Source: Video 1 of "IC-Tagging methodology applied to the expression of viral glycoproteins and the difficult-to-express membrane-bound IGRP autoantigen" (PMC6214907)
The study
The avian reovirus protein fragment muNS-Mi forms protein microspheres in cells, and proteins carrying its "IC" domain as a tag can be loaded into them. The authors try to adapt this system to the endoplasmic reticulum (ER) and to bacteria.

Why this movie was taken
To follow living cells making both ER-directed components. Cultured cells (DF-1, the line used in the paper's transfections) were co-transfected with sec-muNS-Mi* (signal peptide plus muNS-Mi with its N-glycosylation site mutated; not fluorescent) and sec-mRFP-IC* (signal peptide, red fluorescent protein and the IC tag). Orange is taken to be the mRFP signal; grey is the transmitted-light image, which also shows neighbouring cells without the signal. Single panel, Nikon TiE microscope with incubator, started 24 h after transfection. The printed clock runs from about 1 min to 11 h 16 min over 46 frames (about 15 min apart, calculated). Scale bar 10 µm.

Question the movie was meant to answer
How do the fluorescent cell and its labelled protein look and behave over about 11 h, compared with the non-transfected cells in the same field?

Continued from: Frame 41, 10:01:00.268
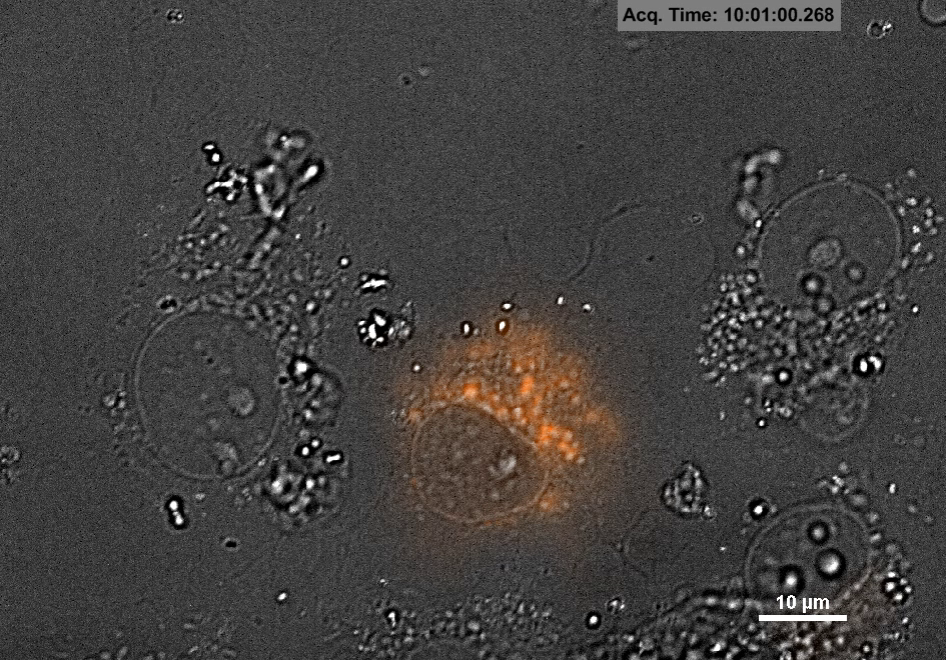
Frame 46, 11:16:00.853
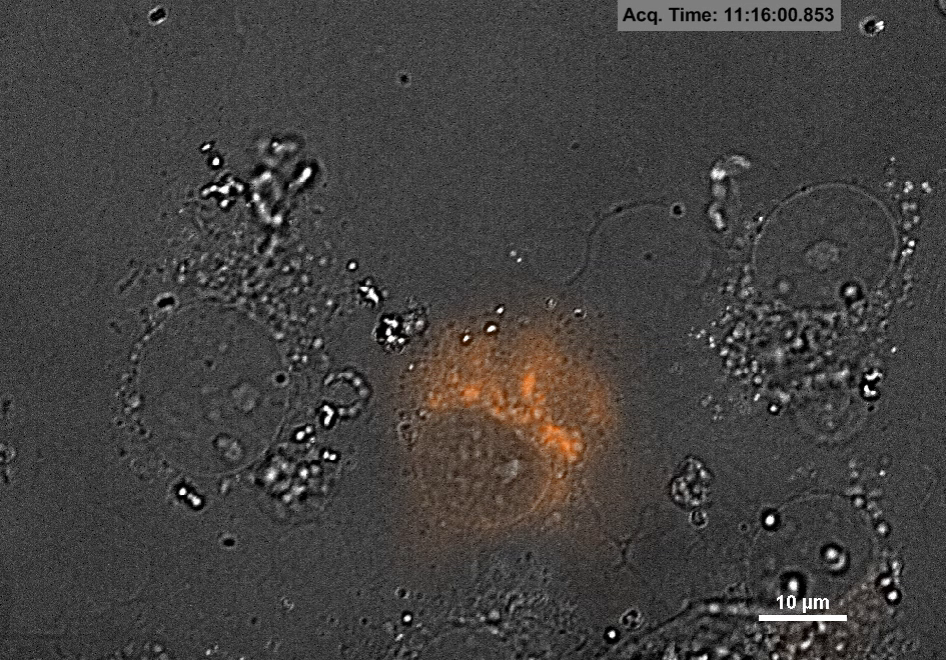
The transfected cell ends the movie still viable, with its bright mRFP bodies confined around the nucleus and still being repacked. The beaded file at the opposite nuclear edge bunches into a compact patch by 11:01, then lengthens with lobes by 11:16, another reversible cycle. The shoulder and mid-cluster patches stay anchored, now for over four hours. The small labelled body below the shoulder drops out of view by 10:31, perhaps joining the row there.

Total mRFP signal has fallen by about a third since the start, steadily and without a jump, and the nuclear signal by about 40%. Fading in both places fits bleaching, or loss outpacing synthesis, better than bodies releasing mRFP into the nucleus. The cluster's outer part looks smoother and more evenly lit, and its lobed margin rounds out again. The lower envelope blurs at the same time, so cell thickening or a focal shift probably adds to this. The unlabelled granular body, probably the old refractile granule, still sits beside the envelope, while an unlabelled neighbour carries a ring-like protrusion about 5 µm across.

Over 11 h, then, the cell tolerates its cargo without rounding up or gathering it into one mass. Without an ER marker or a muNS-Mi* label, the movie cannot distinguish ER-held microspheres from lysosomes.

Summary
DF-1 cells were made to co-express ER-targeted muNS-Mi*, meant to build microspheres, and sec-mRFP-IC*, meant to load into them. At 1 min the expressing cell already holds mRFP in bodies of roughly 1 µm beside and below its nucleus, among poorly labelled granules. A weaker, even signal fills the nucleus and is lower over its nucleoli, so some mRFP is probably outside the ER. From 0:46 to 2:01 the cell packs some bodies into a raft, then loosens it into a chain. Similar cycles follow at 2:46-3:16 and 4:31-5:31. Possible single-cargo moves of about 10 µm or more between frames (3:31, 4:01, 9:01) suggest motor transport, although identity is unproven at 15-minute intervals.

The main cluster stays juxtanuclear throughout, while nucleus and cluster turn together by about 80° between 0:31 and 8:31. From about 7:00 its brightest patches hold their places while smaller groups still rearrange, and at 10:01 separate bodies are visible again. Total mRFP signal falls steadily by about a third, in the nucleus as well. By 11:16 the outer cluster looks smoother and fewer bodies are distinct; fading and focus probably explain this, but loss of packaging cannot be excluded. The nucleus repeatedly flattens and rounds without visible rupture.

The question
Partly. The movie shows that the fluorescent cell survives about 11 h without visible death or division, keeping its mRFP bodies perinuclear, mobile and never gathered into one mass (1 min, 2:01, 3:46, 7:01, 11:16). Diffuse mRFP outlines a cell that stays spread, at roughly 1,000-1,200 µm². Neighbours with little or no mRFP also reshuffle granules, move their nuclei about 10 µm and change shape. One swings its granules roughly 75° around its nucleus, so these behaviours need no expression-specific cause. Subtle stress would go unseen, and only one clearly expressing cell is followed.

The movie does not identify the labelled bodies. muNS-Mi* is invisible and no ER or lysosome marker is present, so microspheres in ER and mRFP-filled vesicles both remain possible. A control expressing sec-mRFP-IC* alone is also missing. The fading could be bleaching or net loss of protein.

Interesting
Labelled bodies touch and separate without lasting wholesale fusion (1:16-2:01, 4:31-5:31, 10:01-11:16). This suggests solid particles or membrane-bounded carriers rather than freely coalescing droplets. I am moderately confident. Imaging every few seconds in 3D, photobleaching single bodies, and co-labelling ER, lysosomes and muNS-Mi* would test it.

Nucleus, nucleoli and cluster rotate the same way, and the nuclear face flattens against the cluster, most clearly at 3:46, then recovers by 5:31. A centrosome tied to the envelope could explain both. The movements are clear but their cause is not, since neighbours show similar ones. Labelling centrosome and microtubules, then inhibiting dynein or depolymerising microtubules, would test it.

Nuclear mRFP suggests incomplete ER targeting or retention. In other work cytosolic GFP-IC alone spread through cells, but with muNS-Mi it was confined to inclusions (PMC2980485). Stray light limits my confidence to moderate; confocal imaging with an ER marker would decide.

Two nucleoli at 1 min become one polygonal body from 4:01, both in transmitted light and as mRFP-poor shadows, and stay so. Nucleolar fusion is likely, but one rotating over the other is possible. My confidence is moderate: this is one focal plane. 3D imaging of a nucleolar marker in expressing and control cells would decide.

